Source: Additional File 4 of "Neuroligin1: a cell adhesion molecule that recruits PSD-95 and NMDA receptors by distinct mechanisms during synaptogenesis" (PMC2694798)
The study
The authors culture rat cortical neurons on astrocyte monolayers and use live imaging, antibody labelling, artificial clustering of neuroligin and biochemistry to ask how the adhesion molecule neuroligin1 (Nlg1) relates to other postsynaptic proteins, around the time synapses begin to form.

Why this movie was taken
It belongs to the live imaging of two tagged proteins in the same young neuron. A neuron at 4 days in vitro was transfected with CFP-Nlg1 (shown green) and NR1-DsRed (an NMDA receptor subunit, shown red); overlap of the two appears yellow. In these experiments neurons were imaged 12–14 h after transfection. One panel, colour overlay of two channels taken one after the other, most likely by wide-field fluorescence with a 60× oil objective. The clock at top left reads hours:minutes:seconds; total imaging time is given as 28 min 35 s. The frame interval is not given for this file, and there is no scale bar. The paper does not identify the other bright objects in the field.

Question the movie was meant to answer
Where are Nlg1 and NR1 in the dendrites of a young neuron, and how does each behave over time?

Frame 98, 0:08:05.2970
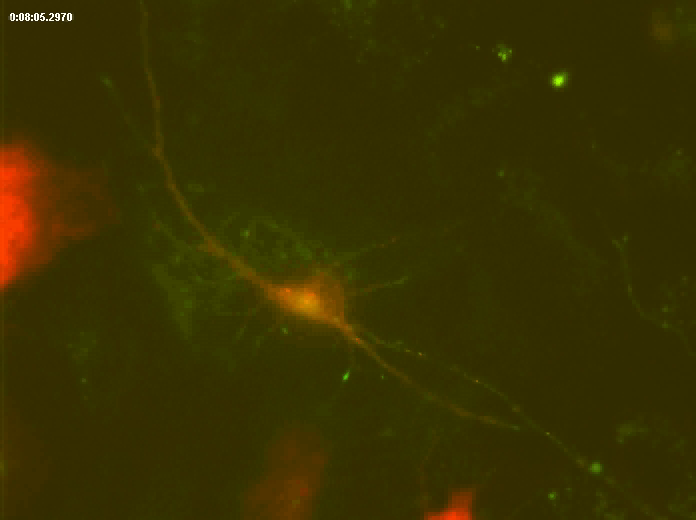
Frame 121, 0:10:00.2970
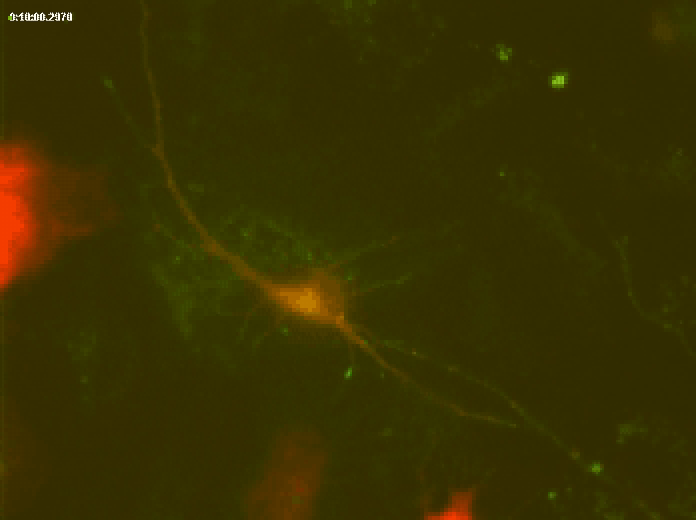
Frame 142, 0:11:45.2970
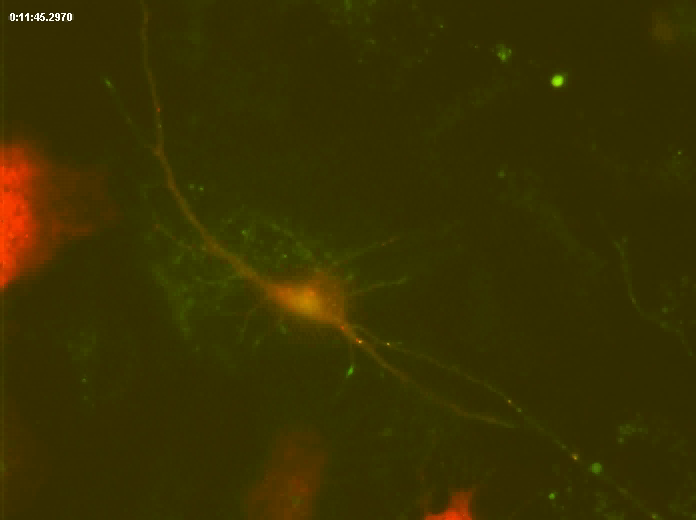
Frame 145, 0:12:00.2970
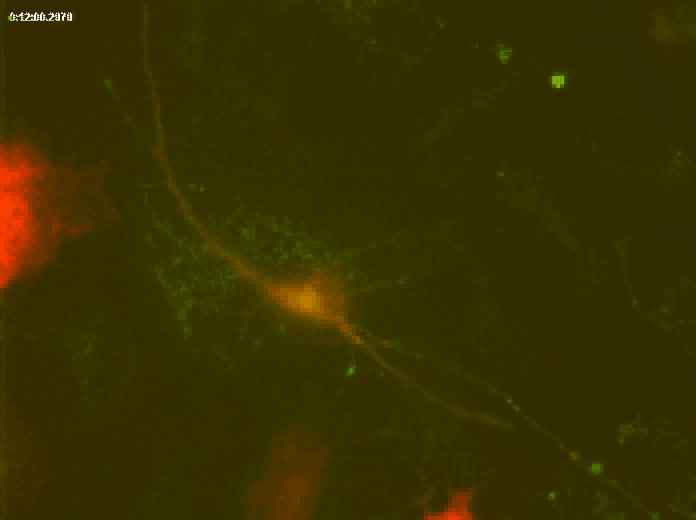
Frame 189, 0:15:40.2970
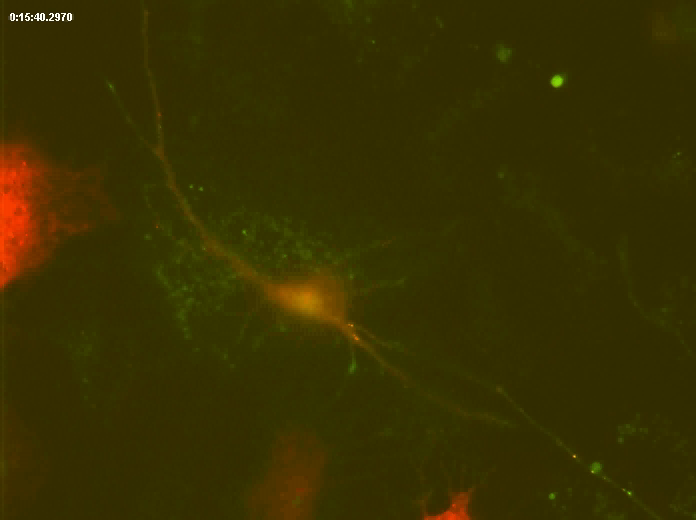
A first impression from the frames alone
Nlg1/NR1 carriers on one thin, possibly axonal, neurite run almost only toward the soma. Seen: successive bright mixed puncta run inward in bursts and pauses, one after another. Two runs each exceed a soma length (about 16:00-19:40 and 20:00-24:00), and probable arrivals at the soma's edge come near 09:50, 15:40 and 27:20. Only one faint NR1-rich spot probably goes outward (15:20-17:00). Nlg1 and NR1 stay coincident through the resolved runs, and neighbouring puncta stay fixed, so a pull on the neurite is unlikely. Known: axonal microtubules share one polarity, while dendritic ones are mixed. Inference: two nominally postsynaptic proteins may be entering a young axon and being returned together by dynein in endosomes, a retrieval route that could help polarise them. The alternative is an immature dendrite with net retrieval. The movie does not identify the neurite.

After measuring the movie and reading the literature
Receptor carriers in one thin neurite run home
In one thin process of one young neuron, all 41 tracked runs of spots carrying synapse proteins went toward the cell body over half an hour, with a single outward run found by eye; whether this process is the axon was not tested.

What would settle this cannot be run here: no axon marker, no raw channels, no second cell, no motor or endosome test. The claim is therefore one neurite in one cell.

A young cortical neuron sends one thin process, at least about 105 um long, out of the field at lower right. Straightened along it, the movie shows spot after spot stepping toward the cell body, pausing and restarting. By a rule close to the paper's own for a mobile cluster, 41 of 41 runs in the Nlg1 channel and 39 of 39 in the NR1 channel are inward. Mirrored data reverse the result, and each third of the recording contributes ten inward tracks and none outward. By eye there is one exception, a faint spot moving outward about 12 um in frames 185-203. The pattern starts at frame 1, not 74.

Several measurements weaken the case. Single steps are 216 inward to 21 outward, and 12 of 42 tracks go nowhere. A lag-correlation index is only 1.2-1.5. Outward copies at half and quarter brightness were recovered 10 and 3 times of 15, so a dim outward supply may be missed and net flux is unknown. Paused spots creep inward; landmarks move by 1.6-3.3 px. The punctum that looks fixed was not returned by my automatic stationary list. Still, long runs with independent pauses are not a pull. The 20:00-24:00 'run' is a diffuse swelling.

Is it an axon? Length and low diffuse NR1 with similar Nlg1 favour it. The comparison with other processes helps little: few runs, mostly near the base in the thick one, and the upper dendrite also drifts inward. Width does not separate them, and speed matches the paper's dendritic packets (8.8 um/min). I put axon at 0.6. Dynein, endosomes and retrieval are untested, and the paper finds Nlg1 clusters largely at the surface. Tight coincidence of the two colours cannot be read from this file; the separate channels of Fig 8A show one such spot.

The paper reports co-transport and shows a packet going out and back in the thick process of what appears to be this cell; in the passages read I found no direction counts. Mostly retrograde Rab11 transport in cortical axons is known at 16 DIV, whereas Rab11 is equal in axons and dendrites at 4 DIV. What remains new is cargo and age, in one unproven axon. Next: sort the authors' 11 imaged cells by neurite, from raw data, and repeat with an initial-segment marker.

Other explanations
1. Thin immature dendrite with uniform microtubules or net retrieval. For: authors' label, net inward drift in the upper dendrite too, dendrite-like speed. Against: length, low diffuse NR1, 41 of 41 inward runs. About 0.35.

2. Outward carriers exist but are too dim or fast for this compressed file. For: quarter-brightness copies recovered only 3 of 15, half-brightness 10 of 15; keyframe resets every 24 frames; one faint outward spot. It leaves the bias of bright carriers standing but forbids a net-flux claim. Compatible with either neurite identity; cannot be excluded.

3. Retraction, drift or bulk flow. For: paused puncta creep inward; the upper branch tip retracts; landmarks shift by 1.6-3.3 px. Against: runs of 7-40 px with independent pauses, and a punctum near px 270 fixed by eye, though my automatic stationary list did not return it. About 0.03 for the runs; may explain part of the creep.

4. Stress or overexpression with clearance of tagged protein. For: 12-14 h expression, 2.4-2.6-fold raised Nlg1, bleaching, and a thick process that appears to shorten. Untested; may coexist with the best explanation.

5. Compression or display artefact. Against: tracks continue across keyframes, and a published panel shows an inward spot on this neurite. About 0.01.

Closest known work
Nearest opened: PMC5779230 (passages). Rab11 vesicles in rat cortical axons move mostly retrograde at 16 DIV, dendrites balanced; a leaky exclusion, seen with overexpressed cargo. Same pattern. Left as new here: the cargo (Nlg1/NR1) and the age (about 4-5 DIV), in one neurite whose axon identity is unproven.

PMC2694798 (source, passages): probably the same cell, co-transport and speed; differs in that direction per neurite is not counted and the processes are called dendrites.

PMC6124649 (review, passages): integrins removed from mature CNS axons by predominant retrograde transport (ARF6); Rab11 equal in axons and dendrites at 4 DIV and integrins enter young axons. This speaks against expecting strong retrieval so early.

PMC4814528 (review, passages): somatodendritic organelles that escape into axons are retrieved by dynein or myosin. Same idea; no Nlg1/NR1 in what I read.

PMC9433327 (passages): dendritic receptors endocytosed in the axon initial segment and sent to late endosomes. Related clearance.

PMC10035078 (passages): Rab7 compartments in dendrites about 50:50, with retrograde bias when RILP is present. Bears on the dendrite rival.

Search hits only, not opened: PMC5702059, PMC4987411, PMC6837583, PMC4049477. Ten searches of open titles and abstracts found no direct match; that is a limited search.

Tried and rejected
- Lag-correlation direction index: thin neurite 1.2-1.5 inward, upper dendrite 1.01-1.16, thick process 1.0. Agrees in sign but is much weaker than the run counts; paused spots swamp it.
- Red/green coincidence in the movie: not usable, colour is subsampled.
- Fisher test, thin against other processes: R p=7e-5 (4e-4 with the outward run added), G p=0.014. Runs are not independent, regions are not matched, and brighter processes hide spots; indicative only.
- Neurite width as an axon mark: not decisive.
- Automatic list of stationary puncta: failed to return the px 270 punctum, so its fixity rests on frames and kymograph by eye.
- Additional File 3 as a control: wrong channels and field.

